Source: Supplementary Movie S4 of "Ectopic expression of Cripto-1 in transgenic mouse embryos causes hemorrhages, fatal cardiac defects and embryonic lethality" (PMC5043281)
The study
The authors made transgenic mice (RCLG) in which human Cripto-1, together with firefly luciferase, is switched on when Cre recombinase removes a floxed mRFP-stop cassette. Crossing them to EIIa-Cre mice, in which Cre acts from the early embryo onwards, gives RCLG/EIIa-Cre embryos with widespread Cripto-1 expression. The authors ask what this does to embryonic development, including the heart.

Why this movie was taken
It is one of a series filming hearts removed from control and RCLG/EIIa-Cre embryos at successive stages, E12.5 to E16.5; this one is E15.5. Two whole isolated hearts lie side by side on a dark background: control (EIIa-Cre) on the left, RCLG/EIIa-Cre on the right. It was taken by video microscopy on a Nikon AZ-100 (the supplement calls it DIC). No stain or fluorescent reporter is described for this movie. There are no labels, clock or scale bar in the frames seen; frame interval and playback speed are not stated.

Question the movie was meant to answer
What movement, if any, does each isolated heart show, and how do the two compare?

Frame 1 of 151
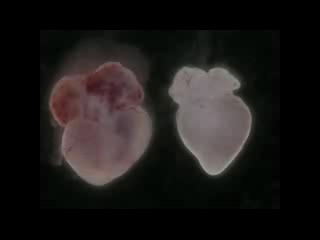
Each E15.5 heart already has two atria over two ventricles, with septation normally essentially complete by this stage. In a working heart, pacemaker cells of the sinoatrial node fire spontaneously; the action potential crosses the atria through gap junctions, is delayed at the atrioventricular node, then spreads down the conduction system, and calcium entry triggers sarcomere shortening in each myocyte. Because this rhythm is myogenic, an excised heart can keep beating without nerves or circulation, so the movie tests whether the muscle still generates and conducts its own beat when Cripto-1, a Nodal co-receptor normally silenced in most tissues after early development, stays on.

The control heart still holds blood: haemoglobin darkens both rounded, distended atria, and a fainter shadow in one upper ventricular region suggests blood seen through thicker muscle. The RCLG/EIIa-Cre heart is smaller, with small, crinkled atrial appendages and a narrow, tapering ventricular apex, and its chambers look almost bloodless. That pallor could reflect poor filling or anaemia in the embryo, circulation that stopped before dissection, or simply blood washed out during isolation. Its four-chambered outline suggests that gross chamber formation went ahead, though the septa and valves cannot be seen. One frame cannot show whether either heart is beating.

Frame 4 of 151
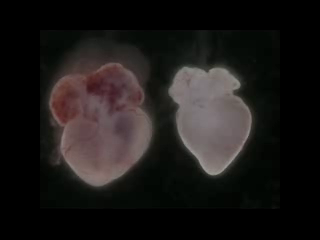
The control heart's ventricles appear to be relaxing and filling, the first sign in the movie that this muscle is working. Their outline bulges outward along the side under the smaller blood-filled atrium, the apex swings slightly, and the shadow in the opposite upper ventricular region becomes darker and sharper. That would fit blood entering the chamber or lying behind a slackening, thinner wall, as calcium is pumped back into the sarcoplasmic reticulum and cross-bridges detach. The crest of the larger atrium dips slightly, so atrial emptying may contribute, but the change is too small to separate this from the whole heart tilting. Seeing the shape return would establish a beat.

The RCLG/EIIa-Cre heart keeps its atrial and ventricular contours over the same interval, so the control's movement is not a shift of the whole field. This could be a pause between slow beats as easily as quiescence, so it does not yet show failure of pacemaking, conduction or contraction.

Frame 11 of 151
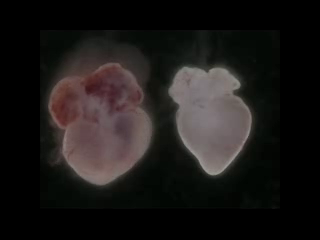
The control heart is beating: its ventricles rest relaxed for most of the interval, then contract abruptly at the end. The ventricular side under the smaller atrium draws inward and the apex lifts and swings, reversing the earlier bulging and supporting the reading of relaxation. The heart also turns slightly as a whole, so part of the movement is rotation, but the ventricular outline shrinks by about 2%, which needs muscle shortening. Calcium released from internal stores is engaging the cross-bridges. The opposite ventricle's outer edge has not drawn in yet, so the two sides may not shorten together.

The smaller atrium shifts downward and outward while staying full of blood, probably pulled by the ventricular base descending toward the apex. No separate atrial contraction precedes the ventricular one, so the frames cannot tell whether the atria triggered it between two images or a lower pacemaker did.

The RCLG/EIIa-Cre heart shows no movement through this pause and contraction, though a slower rhythm remains possible.

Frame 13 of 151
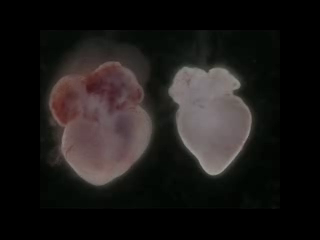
The control ventricles are relaxing on one side while the other is at its most contracted, so this beat is staged. The wall beneath the smaller atrium has recoiled about two thirds of the way and that atrium has sprung back almost to rest, as expected once calcium is returned to the sarcoplasmic reticulum, partly expelled by sodium-calcium exchange, and cross-bridges detach. The apex, however, stays mostly lifted, the opposite ventricle's outer edge has now drawn in, and the ventricular outline is at its smallest, about 3% below rest. Excitation may reach the opposite ventricle later, or the heart may untwist and tilt so that its two sides appear out of step.

The larger atrium's crest rises while the apex is still up, so this side of the heart is probably being carried upward together, with the atria moved passively. Both atria stay full, and no separate atrial contraction is evident.

The RCLG/EIIa-Cre heart keeps its atrial and ventricular contours throughout this control beat. A slower rhythm is still not excluded.

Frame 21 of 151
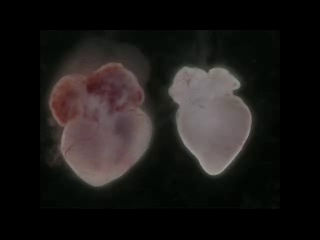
The control heart's ventricles finish relaxing and then rest. By frame 15 the apex has dropped most of the way back and the outline has begun to widen again; by about frame 19 little more changes. The wall beneath the smaller atrium, which relaxed first, adds only a small further bulge. Late cross-bridge detachment in the apex and opposite ventricle, together with elastic settling, would explain this tail before diastole, when pacemaker cells drift back to threshold.

A fine dark line across the earlier-relaxing ventricular wall becomes longer and clearer. It is probably a superficial coronary vessel containing red cells, perhaps a vein, since veins form beneath the epicardium while arteries run within the muscle in the mouse embryo (PMC4124867). It may be refilling once the wall stops squeezing it, although rotation of the heart could also expose it. The larger atrium's crest dips slightly, as it did around frame 4. That repetition ties the dip to late relaxation, but both atria stay full, so tilting explains it as well as emptying.

The RCLG/EIIa-Cre heart again shows no contraction in its atria or ventricles.

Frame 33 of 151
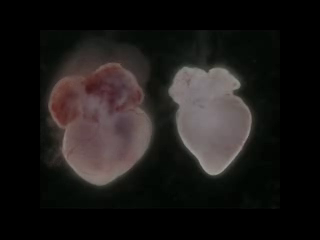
The control heart's ventricles stay relaxed through nearly all of this interval, then contract again between frames 31 and 33, so the beat recurs. The ventricular side beneath the smaller atrium draws inward, the apex lifts and swings, and the smaller atrium is again pulled down and outward while remaining full. Part of the fine surface vessel fades, which fits compression by shortening muscle, though rotation still contributes. The opposite ventricle's shadow persists and its outer edge has not yet moved, just as at the start of the previous beat, so that side again seems to lag.

This contraction comes 22 frames after the last. If the relaxation at the start followed a beat, the preceding interval looks shorter, but the opening images change every frame and later ones only about every second frame, so the two intervals cannot be compared reliably and do not yet show an irregular rhythm. No atrial contraction visibly precedes this one.

The RCLG/EIIa-Cre heart stays still through a second control beat, making quiescence likelier without showing whether pacemaking, conduction or contraction has failed.

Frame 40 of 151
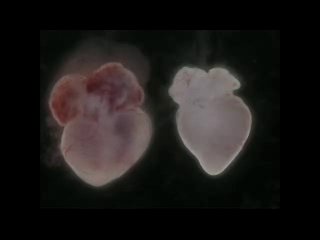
The control ventricles pass through the peak of their contraction and then relax, completing a second cycle in stages. By frame 35 the apex has lifted further and the opposite ventricle's outer edge has drawn in, so the ventricular outline is at its smallest, nearly 4% below rest, and that ventricle's shadow is faintest. Meanwhile the wall beneath the smaller atrium is just starting to ease and the atrium to lift. By frame 38 this wall and atrium are almost back to rest, with the apex and opposite side following by frame 40. The first beat had the same order, so the wall beneath the smaller atrium probably shortens and relaxes earlier than the other side, through uneven spread of excitation or a twisting motion of the whole heart.

The fainter shadow at peak contraction fits a thickening wall or a little displaced blood. Both atria remain full and show no separate contraction, so this beat's origin is still unresolved.

The RCLG/EIIa-Cre heart stays motionless through this relaxation too, although its muscle might still respond if paced.

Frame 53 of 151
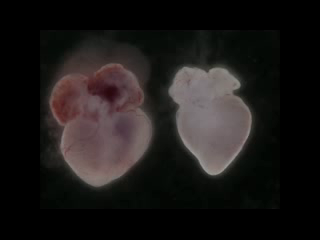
The control heart's larger atrium now appears to contract while its ventricles are still relaxed, the first sign of a separate atrial beat. After a long rest its outer wall bulges very slightly at frame 51; at frame 53 blood abruptly gathers into a dense pool toward its inner, lower part while its crest and lower outer wall draw in. Shortening atrial muscle is probably squeezing blood toward the atrioventricular junction, though blood moving in from the venous side could also darken the pool. A field-wide image refresh falls on the same frame, but the pool darkens far more than anything else in the field, so the gathering is real. The ventricular shadow's tint change is not reliable.

The smaller atrium's outer edge only continues a slow inward creep that accompanies each diastole, with at most a slight extra step, so its contraction is doubtful. The ventricular outline and apex hold still, so the larger atrium's movement is not the passive pull seen before. A ventricular beat following promptly would support atrioventricular conduction; otherwise the beat may be blocked or the chambers paced independently.

The RCLG/EIIa-Cre heart keeps its contours, with neither atrial nor ventricular contraction.

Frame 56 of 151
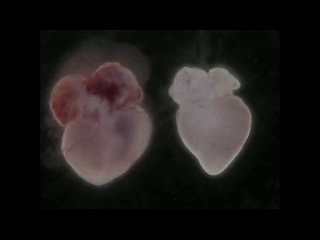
The control ventricles contract directly after the larger atrium's beat, so an impulse may have crossed from atria to ventricles. By frame 54, one frame after the squeeze, the ventricular side beneath the smaller atrium has drawn inward, the apex has lifted and swung, and the smaller atrium has been pulled down. This order fits the atrioventricular node delaying the impulse before releasing it to the ventricles. One pairing cannot exclude coincidence between independent pacemakers. The ventricular interval, 21 frames after one of 22, favours a fairly regular rhythm.

By frame 56 the apex has lifted slightly further and the opposite ventricle's outer edge has drawn in, bringing the ventricular outline to its smallest, while the wall beneath the smaller atrium already eases outward. That is the order of the two earlier beats: one side is relaxing as the other reaches its peak. The larger atrium's crest has also risen, as in those beats, so it is probably being carried by the ventricles. Its dense blood pool has only slightly paled and stays gathered.

The RCLG/EIIa-Cre heart keeps its atrial and ventricular contours through a third control ventricular beat.

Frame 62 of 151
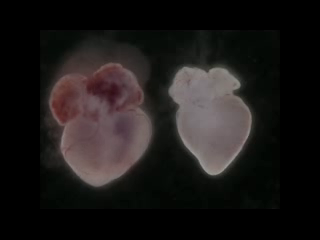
The control ventricles finish relaxing and return toward diastolic rest, closing a third contraction-relaxation cycle. By frame 58 the side beneath the smaller atrium has recovered most of its bulge and the smaller atrium has lifted, while the apex is only about halfway back. The apex and the ventricular outline recover mainly by frame 60, with the opposite ventricle's outer edge settling slightly later. All three beats have now shown this order, which makes a consistent regional difference more likely than chance. Later excitation or slower cross-bridge detachment on the opposite side could cause it, and so could untwisting of the whole heart.

The larger atrium's dense blood pool slowly becomes paler and more diffuse, as relaxing atrial muscle or settling blood would allow. Its crest dips again in late ventricular relaxation, without blood being newly gathered toward the junction, so passive tilting explains this better than another atrial contraction.

The RCLG/EIIa-Cre heart remains motionless, with no delayed response in atria or ventricles.

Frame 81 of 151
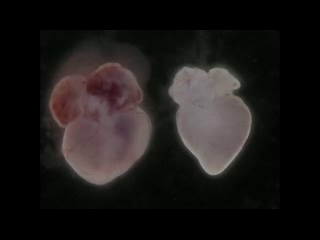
The control heart's larger atrium moves on its own well before the next ventricular beat. By frame 71 its outer wall bulges outward while the ventricles and smaller atrium stay at rest; by frames 73-75 that wall draws back and blood darkens again in the inner, lower pool. This looks like a local atrial contraction: one region may shorten first, push blood into a slack neighbouring wall, and then that wall recoil or contract in turn.

The ventricles contract between frames 79 and 81, their fourth contraction in the movie. The side beneath the smaller atrium and the opposite ventricle's outer edge draw inward, the apex lifts and swings, the fine surface vessel fades, and the base pulls the smaller atrium downward. The opposite shadow persists, so ejection there again looks small. The beat follows the atrial movement by about 6 to 10 frames, against 1 to 3 for the previous pairing. Conduction could be slow and variable, the atrial beat blocked, or the chambers paced independently, so the case for regular atrioventricular coupling weakens.

The ventricular interval is 27 frames, against 22 and 21 before, so the rhythm may be slowing, although one longer interval could be ordinary variation.

The RCLG/EIIa-Cre heart stays still throughout.

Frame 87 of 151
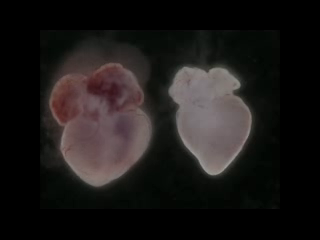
The control ventricles relax and recoil toward diastolic rest, completing the fourth contraction-relaxation cycle. By frame 83 the side beneath the smaller atrium has bulged outward, the apex has dropped and swung back, and the smaller atrium has lifted, all about 70% or more recovered. The opposite ventricle's outer edge stays drawn in and eases out only gradually, so the ventricular outline as a whole is about a third recovered at frame 83 and three quarters by frame 87. The opposite side again trails, as in the earlier beats, although the apex now keeps pace with the first wall. The last cross-bridges are probably detaching there as cytosolic calcium returns to its resting level, with elastic settling contributing.

The surface vessel darkens and its branching becomes clear as the muscle slackens, consistent with coronary refilling or with rotation into view. The larger atrium's outer edge keeps easing outward until about frames 85 to 87, at the same pace as the opposite ventricle next to it, so passive carriage explains it without a further atrial event.

The RCLG/EIIa-Cre heart shows no contraction or delayed response.

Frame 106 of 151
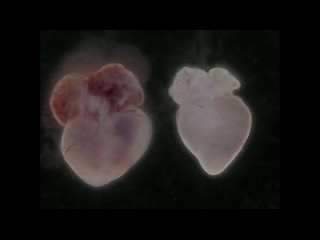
The control heart rests in diastole for most of this interval, then its larger atrium moves again at frame 105, before any ventricular movement. Blood darkens in the inner, lower pool as the atrium's outer wall bulges outward, while the ventricular side and apex hold their relaxed position. The wall movement resembles that of frames 71-73, and again suggests a local atrial contraction pushing blood into a slack neighbouring wall. It comes one frame before a field-wide image refresh, so the refresh does not explain it, though the gathering is much weaker than at frame 53.

The smaller atrium's outer edge is also further in, but it has crept there gradually since the last beat, as in every diastole. That is better explained by slow settling or filling than by contraction, so only the larger atrium shows an atrial event.

Twenty-five frames have passed since the fourth ventricular contraction, so the longer previous interval was probably not a one-off. Whether and when the ventricles follow will test how tightly the chambers are coupled.

The RCLG/EIIa-Cre heart keeps its atrial and ventricular contours throughout.

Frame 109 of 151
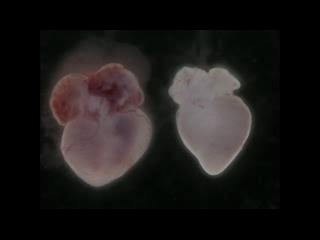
The control ventricles are still at rest, so the larger atrium's movement has not been followed promptly by a beat. By frames 107-109 that atrium's outer wall has drawn back in, as expected if the bulged wall recoils or shortens in turn, while its blood stays pooled toward the inner, lower part.

The smaller atrium's edge and the ventricular wall beneath it shift only marginally, far less than in any contraction so far, and the apex does not lift. No ventricular beat has therefore taken place. At least four frames have now passed since the atrial movement, longer than the first pairing allowed. The impulse may be held or blocked at the atrioventricular junction, or this atrial activity may be local and never have reached it. This interval does not strengthen the case for conduction.

The RCLG/EIIa-Cre heart remains motionless.

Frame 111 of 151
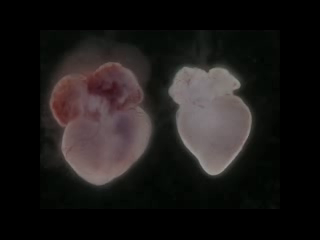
The control ventricles are contracting for the fifth time. Both ventricular sides draw inward while the apex lifts and swings, and the outline shrinks by about 3%, which points to real muscle shortening beyond simple tilting. The smaller atrium is pulled down with the base, the fine surface vessel fades, and the shadow in the opposite ventricle becomes fainter and narrower. That fits a thickening wall or a little displaced blood.

This beat comes about six frames after the larger atrium's movement at frame 105. Earlier lags were 1 to 3 frames for the first such movement and about 6 to 10 for the second, and the first two ventricular beats had no visible atrial event before them. A conducted beat with variable delay is possible, but loosely coupled or independent pacemakers would produce the same pattern, so atrioventricular conduction remains unproven.

The ventricular interval has lengthened to 30 frames, after 22, 21 and 27, perhaps from slower pacemaker firing.

The RCLG/EIIa-Cre heart remains still.

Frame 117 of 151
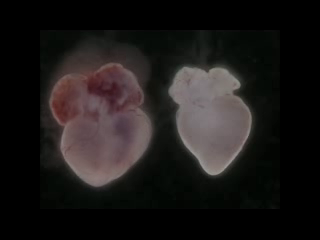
The control ventricles relax and settle into diastole, completing the fifth contraction-relaxation cycle. Most of the recoil is over by frame 113, when the apex has dropped and swung back and the side beneath the smaller atrium has moved outward. The smaller atrium finishes lifting by about frame 115 and the outline then holds. Despite the longer wait before this beat, relaxation still takes only a few frames. The slower rhythm therefore more likely reflects later impulse initiation than muscle that cannot clear calcium and release its cross-bridges, although a subtle slowing of relaxation would be hard to see.

The surface vessel lengthens and darkens again, and the opposite ventricle's shadow broadens slightly, as a thinning wall or a little returning blood would allow. The larger atrium's crest dips as after earlier beats, but much of its blood stays pooled inward, so exchange with the ventricle is probably small.

The RCLG/EIIa-Cre heart has now stayed motionless through five control ventricular beats.

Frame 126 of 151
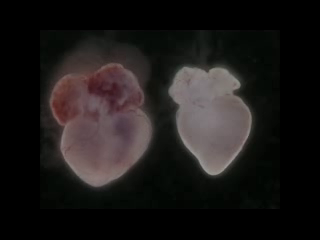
The control heart rests in diastole through this interval, its ventricles holding their relaxed outline and apex position while the surface vessel stays visible. Pacemaker cells are presumably drifting back toward threshold, with myocyte calcium too low to engage the cross-bridges.

The smaller atrium's outer edge moves slightly inward, but does so in small steps from about frame 117 onward, as it has in every earlier diastole. Slow settling or filling of the relaxed heart explains this better than atrial contraction. The larger atrium shows neither the outer-wall bulge nor the fresh gathering of blood that marked its earlier events; its pool slowly pales instead, as blood disperses or refills the chamber. No atrial beat is therefore visible here.

Fifteen frames after the fifth contraction, the absence of a ventricular beat is within the intervals already seen and gives no sign of block or failing pacemaking.

The RCLG/EIIa-Cre heart remains still.

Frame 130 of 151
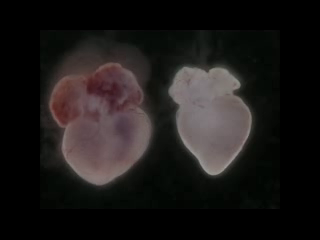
The control ventricles contract for the sixth time. Both ventricular sides draw slightly inward while the apex lifts and swings, as expected when myocytes shorten throughout the wall. The descending base pulls the smaller, still blood-filled atrium down and outward, and the surface vessel fades. The shadow in the opposite ventricle persists, so little blood seems to be ejected there.

No atrial event comes before this beat: the larger atrium neither bulges nor gathers blood, and its pool keeps slowly paling. Only three of the six contractions have followed a visible larger-atrium movement, and at different delays. A weak or hidden atrial beat between images cannot be excluded, but a lower pacemaker could also be firing the ventricles directly.

This beat comes only 19 frames after the fifth, against 30 before it, so my reading of steadily slowing pacemaker firing no longer holds. Irregular impulse initiation or conduction is likelier, perhaps from an unstable or shifting pacemaker in the excised heart.

The RCLG/EIIa-Cre heart shows no contraction.

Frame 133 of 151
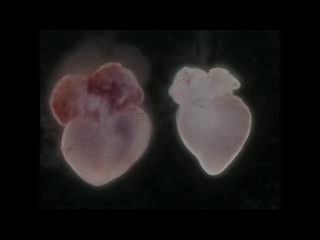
The control ventricles are partway through recoil from their sixth contraction. The side beneath the smaller atrium and the apex have each returned more than half of the way, and the smaller atrium has lifted almost fully, as expected when myocytes clear calcium, cross-bridges detach and the compressed wall springs back. The opposite ventricle's outer edge is still drawn in, so the ventricular outline as a whole has barely widened. That repeats the staged order of the earlier beats, with the side beneath the smaller atrium relaxing first.

The larger atrium's crest has risen, as it does while the neighbouring ventricle is still contracted, so it is probably carried passively. It has not yet made the dip that follows ventricular relaxation, so the last of the settling may still be to come.

Relaxation after this short interval follows the same sequence as after the 30-frame one, at a broadly similar pace given the coarse sampling. That again places the irregularity in impulse initiation or conduction more than in the muscle's ability to relax. Both atria stay full and the opposite ventricle's shadow persists, so little blood seems to have moved.

The RCLG/EIIa-Cre heart remains motionless.

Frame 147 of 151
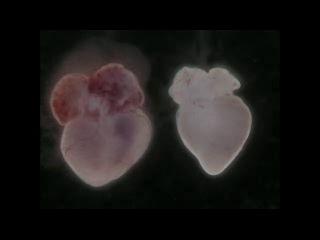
The control ventricles complete their late relaxation and then rest in diastole, closing the sixth cycle. After the fast recoil, the side beneath the smaller atrium eases outward a little more, the apex drifts slightly, and the surface vessel extends into a longer curve, with most of this done by about frame 140. The last cross-bridges are probably detaching while the tissue settles elastically. The larger atrium's crest now makes the dip that was missing at frame 133. Because the dip again accompanies late settling, without blood being newly gathered toward the junction, passive tilting remains its best explanation.

No seventh beat has begun about 17 frames after the sixth contraction. Even the shortest recent interval was about 20 frames, so this pause is no sign of block or failing pacemaking.

The RCLG/EIIa-Cre heart remains motionless across six control beats. It is quiescent on this timescale, but the movie cannot tell loss of pacemaking from failed conduction, failed contraction or death before dissection.

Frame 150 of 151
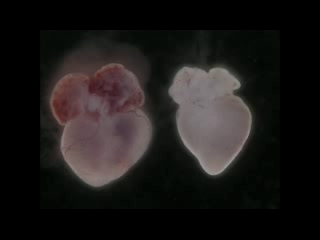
The control heart is still in diastole, with no seventh beat under way. Its ventricular outline, apex and both atrial edges hold their positions, so neither ventricular shortening nor an atrial squeeze leading one is detectable. The sixth contraction was 20 frames ago, close to the shortest recent interval, 19, but well short of the longest, 30, so pacemaker cells are probably still drifting toward threshold.

The blood in both atria looks more mottled and the surface vessel finer, but this comes with another field-wide image refresh and no wall movement. The refresh hardly alters the darkness of the larger atrium's inner pool. That supports the gathering at frame 53, which was many times larger, as a real movement of blood. The pool has now faded nearly to its early level, as if the atrium had slowly refilled or its blood dispersed.

The RCLG/EIIa-Cre heart again keeps its atrial and ventricular contours. The contrast stands: the control muscle still generates an irregular ventricular beat with occasional larger-atrium contractions loosely timed to it, while the Cripto-1 heart shows none, for reasons that could lie in pacemaking, conduction, contraction or earlier death.

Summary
An embryonic heart makes its own rhythm: pacemaker cells fire, the impulse crosses the atria, pauses at the atrioventricular node, then reaches the ventricles, where calcium makes the myocytes shorten. The control heart still beats after excision. At frames 1-4 its ventricles relax, probably after an unseen beat. They then contract six times, at about frames 11, 33, 54, 81, 111 and 130. In each beat the wall draws in, the apex lifts, the base pulls the smaller atrium down, and a probable coronary vessel fades; the ventricular outline shrinks by only about 3-4%. The side beneath the smaller atrium generally moves and relaxes first, and the opposite side trails. The larger atrium moves on its own at frames 53, 71-75 and 105-107, gathering blood in its inner part, before the third, fourth and fifth contractions but at lags from about 1 to 10 frames. The other three have no visible atrial event, so atrioventricular conduction is possible but unproven. Intervals of 22, 21, 27, 30 and 19 frames show an irregular rhythm. The smaller, pale RCLG/EIIa-Cre heart keeps its contours throughout.

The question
The control heart beats spontaneously, with ventricular contraction certain and larger-atrium contraction probable; the RCLG/EIIa-Cre heart shows no detectable movement. The movie answers this clearly for these two hearts. Frames 35 and 81 show control ventricles contracted and frames 117 and 150 show them relaxed, while the other heart's outline stays the same in all four. The series repeats the contrast: at E12.5, E13.5, E14.5 and E16.5 the control heart also moves and the mutant heart does not. However, the E12.5 and E14.5 controls fall still for the last part of their clips, so stillness in a short clip need not mean permanent arrest. The rate per minute is unknown because the real frame interval is not given. Whether Cripto-1 causes the stillness is not answered by this movie: there is one heart per genotype, and lost pacemaking, failed conduction, failed contraction, or death or damage before filming would look alike. Contractions too small to resolve also remain possible.

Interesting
First, the RCLG/EIIa-Cre heart looks almost bloodless, with small, crinkled atria, and is smaller with a narrower ventricular apex. This could mean anaemia, poor filling or earlier circulatory failure, altered ventricular growth or delay, or blood lost during dissection. The difference is clear, its cause uncertain. Blood counts, in utero ultrasound and stage-matched sections of unopened embryos with proliferation and cell-death markers would test it.

Second, the control's larger atrium and its ventricles are loosely timed: the atrial wall twice bulges clearly and recoils while the ventricles rest. Slow variable conduction, block, or separate pacemakers could explain it. I am fairly sure of the atrial movement and unsure of its origin. Simultaneous atrial and ventricular optical mapping at controlled temperature would separate these; pacing with calcium imaging would also show whether the still heart remains excitable.

Third, the two ventricular sides move out of step, one easing while the other is most contracted. Uneven spread of excitation or a twist of the whole heart could produce this. The order recurs, but alternate frames are mostly repeats, so its timing is coarse. High-speed imaging from two angles would help.

